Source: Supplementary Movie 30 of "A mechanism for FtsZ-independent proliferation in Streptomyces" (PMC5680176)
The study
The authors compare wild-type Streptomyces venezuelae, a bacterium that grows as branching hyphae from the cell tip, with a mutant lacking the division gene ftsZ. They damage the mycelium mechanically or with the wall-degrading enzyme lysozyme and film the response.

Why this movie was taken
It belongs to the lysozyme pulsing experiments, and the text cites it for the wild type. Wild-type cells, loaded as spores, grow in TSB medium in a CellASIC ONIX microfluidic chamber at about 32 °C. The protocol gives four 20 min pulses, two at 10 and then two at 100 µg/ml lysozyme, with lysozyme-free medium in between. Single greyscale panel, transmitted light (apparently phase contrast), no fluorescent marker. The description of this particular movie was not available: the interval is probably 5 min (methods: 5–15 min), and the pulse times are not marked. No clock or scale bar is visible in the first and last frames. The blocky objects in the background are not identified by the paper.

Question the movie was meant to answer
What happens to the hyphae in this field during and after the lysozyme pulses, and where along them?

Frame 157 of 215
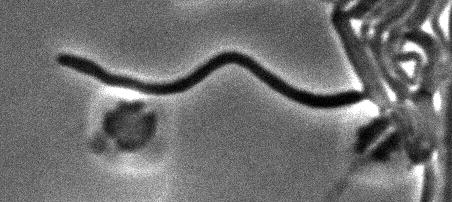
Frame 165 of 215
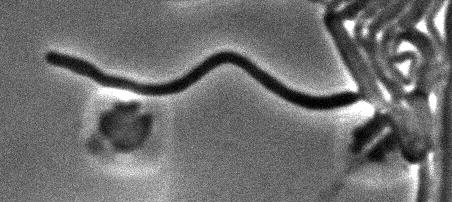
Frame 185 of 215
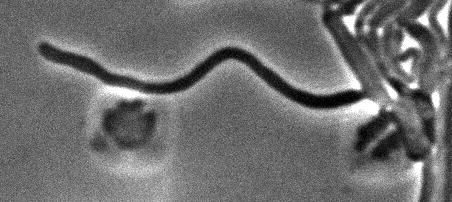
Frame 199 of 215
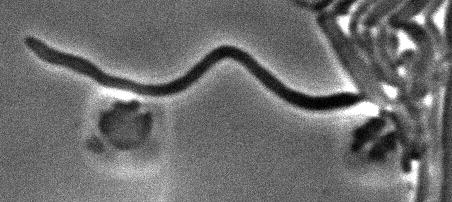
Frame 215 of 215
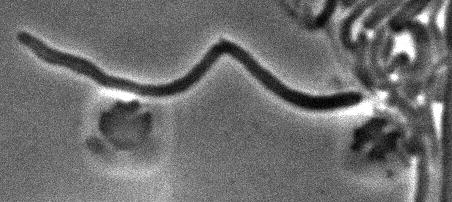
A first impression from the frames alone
Grey hyphal segments turn dark before losing contents: possible two-step death (condensation, then emptying). Seen: between frames 178 and 184 a segment that had been grey becomes strongly dark beside the parent, as the broad body below narrows abruptly. It stays dark through frame 190 and is grey and patchy by 196. The right-hand spore body earlier showed the same order: it contracted to a small dark mass (70-74), then became a ghost (75). Inference: some compartments may lose turgor first, so that the protoplast shrinks and condenses, and only later lose cytoplasm. The parent instead goes straight from swollen grey to ghost in one step (205-206). If real, there are at least two death routes in one mycelium, and darkness in phase contrast is not always a sign of health. Hyphae sliding in a pile is a serious alternative.

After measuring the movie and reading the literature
Some dying hyphae shrink first, empty later
In six of nine hyphal deaths examined in wild-type Streptomyces exposed to lysozyme, the dying part shrank suddenly, stayed dark for about 15 to 50 minutes and only then went pale, so a dark hypha is not always an intact one.

Lysozyme cuts the wall that holds a hypha against its own turgor, and the usual picture is one step: dark cell, then ghost. The first reader suspected an intermediate in Movie 30, where a grey segment turned dark before emptying, but warned of sliding hyphae.

What cannot be tested here comes first. There is no membrane, wall or permeability marker, no marked pulse, and no lysozyme-free or mutant movie was opened. The order of events is seen; its cause is inferred.

The pixel event is real. Three patches along one arc darken together at 182->183 (98 to 53, 72 to 30, 84 to 50 grey levels), stay dark about ten frames and fade together over 192-194, while parent, obstacle and background do not step; drift was 0.3 px. The spore body contracts from 521 to 320 px over frames 69-72 and is pale at 75, though a bright spot and passing hyphae disturb that measurement. In the pile, total density resolved no loss, so cell identity remains open.

Isolated hyphae are better evidence. In Movie 29 a compartment narrows from 12.6 to 11.25 px in one frame, reaches 10.1 and pales three frames after the first narrowing; flanking compartments keep their width, and blobs appear at its side-branch tip before paling. Movie 28 narrows from 9.0 to 7.4 px and pales over 62-64. Movie 27 narrows at 119-121 and pales over 125-128. One Movie 15 compartment does so by eye only. Altogether six of nine examined deaths are two-step, three of them measured on isolated hyphae. Three are one-step at this sampling: the Movie 30 parent, the Movie 15 tip and the Movie 14 tip. The nine are not a census.

The likeliest reading is a breach that releases turgor and some contents, followed after about 15-50 min by loss of the rest. 'Condensation' is only partly right: density falls at the first step and, on isolated hyphae, darkness persists or changes slightly; in Movie 29 it even weakens. Plasmolysis is not excluded, and separate death routes are not shown.

In the passages and figures examined, the paper does not describe this order in wild type; it notes mutant colonies that stopped 'as if turgor was lost' yet stayed dark. Endolysin-holed B. subtilis and leaky, phase-dark E. coli are the nearest relatives. This is a repeated new case of a known kind, and a warning that phase-dark need not mean intact.

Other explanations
1. Sliding hyphae, or collapse of an overlying broad body, exposing another dark cell at 183. For: overlap, and the broad body's right edge moves in the same frame; no resolved change in total density. Against: three patches darken together, hold for about 50 min and fade together. About 0.25 for this segment; under 0.03 for the isolated hyphae.
2. Plasmolysis inside an unchanged wall. Not excluded: no wall marker, and the Movie 29 ghost re-broadens to about 11.5 px, though that width is threshold-dependent on a faint object. About 0.15.
3. Osmotic change at a medium switch. Adjacent compartments do not narrow in Movies 27-29. Under 0.05 as sole cause; a pulse as trigger remains possible and untested.
4. Focus, drift or display. Obstacle and background steady in Movie 30, survivors steady elsewhere. Under 0.03.
5. Two different death programmes. One-step deaths may have a larger hole or a first step shorter than 5 min. About 0.1; nothing here tests it.

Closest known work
Nearest opened: PMC5589764 (passages read), B. subtilis endolysin: holes in the wall, membrane extruded, vesicles released, ghost cells with wall largely intact. Same hole-extrusion-ghost order. Left as new: compartment narrowing timed before paling, with a measured dark interval, in Streptomyces hyphae under lysozyme.
PMC3869158 (passages read): E. coli 'leakers' lose GFP but stay phase dark, 'bursters' become ghosts; same warning that phase-dark is not intact, different organism, trigger and timescale.
PMC8372035 (passages read): E. coli beta-lactam lysis; model predicts turgor and volume fall after bulging. Gram-negative, no compartments.
PMC5680176 (source, opened): phase-dark arrested mutant colonies, unexplained.
PMC4990651, PMC8748795 (abstract openings only): Streptomyces compartments; no such sequence in what was read.

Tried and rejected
Total integrated density around the Movie 30 segment resolved nothing. A whole-crop step detector was swamped by growth and sliding. Width lines in Movie 14 and the Movie 27 'trunk' line were misplaced and are not used. Movie 15 was not stabilised and has a jump in the lower line at frames 120-121. Rejected: simple condensation, since density falls at the first step on isolated hyphae. Rejected: darkening as the general sign; narrowing is the better one. Not established: timing relative to pulses. Literature searches found no Streptomyces paper with this order, but match titles and abstracts only.

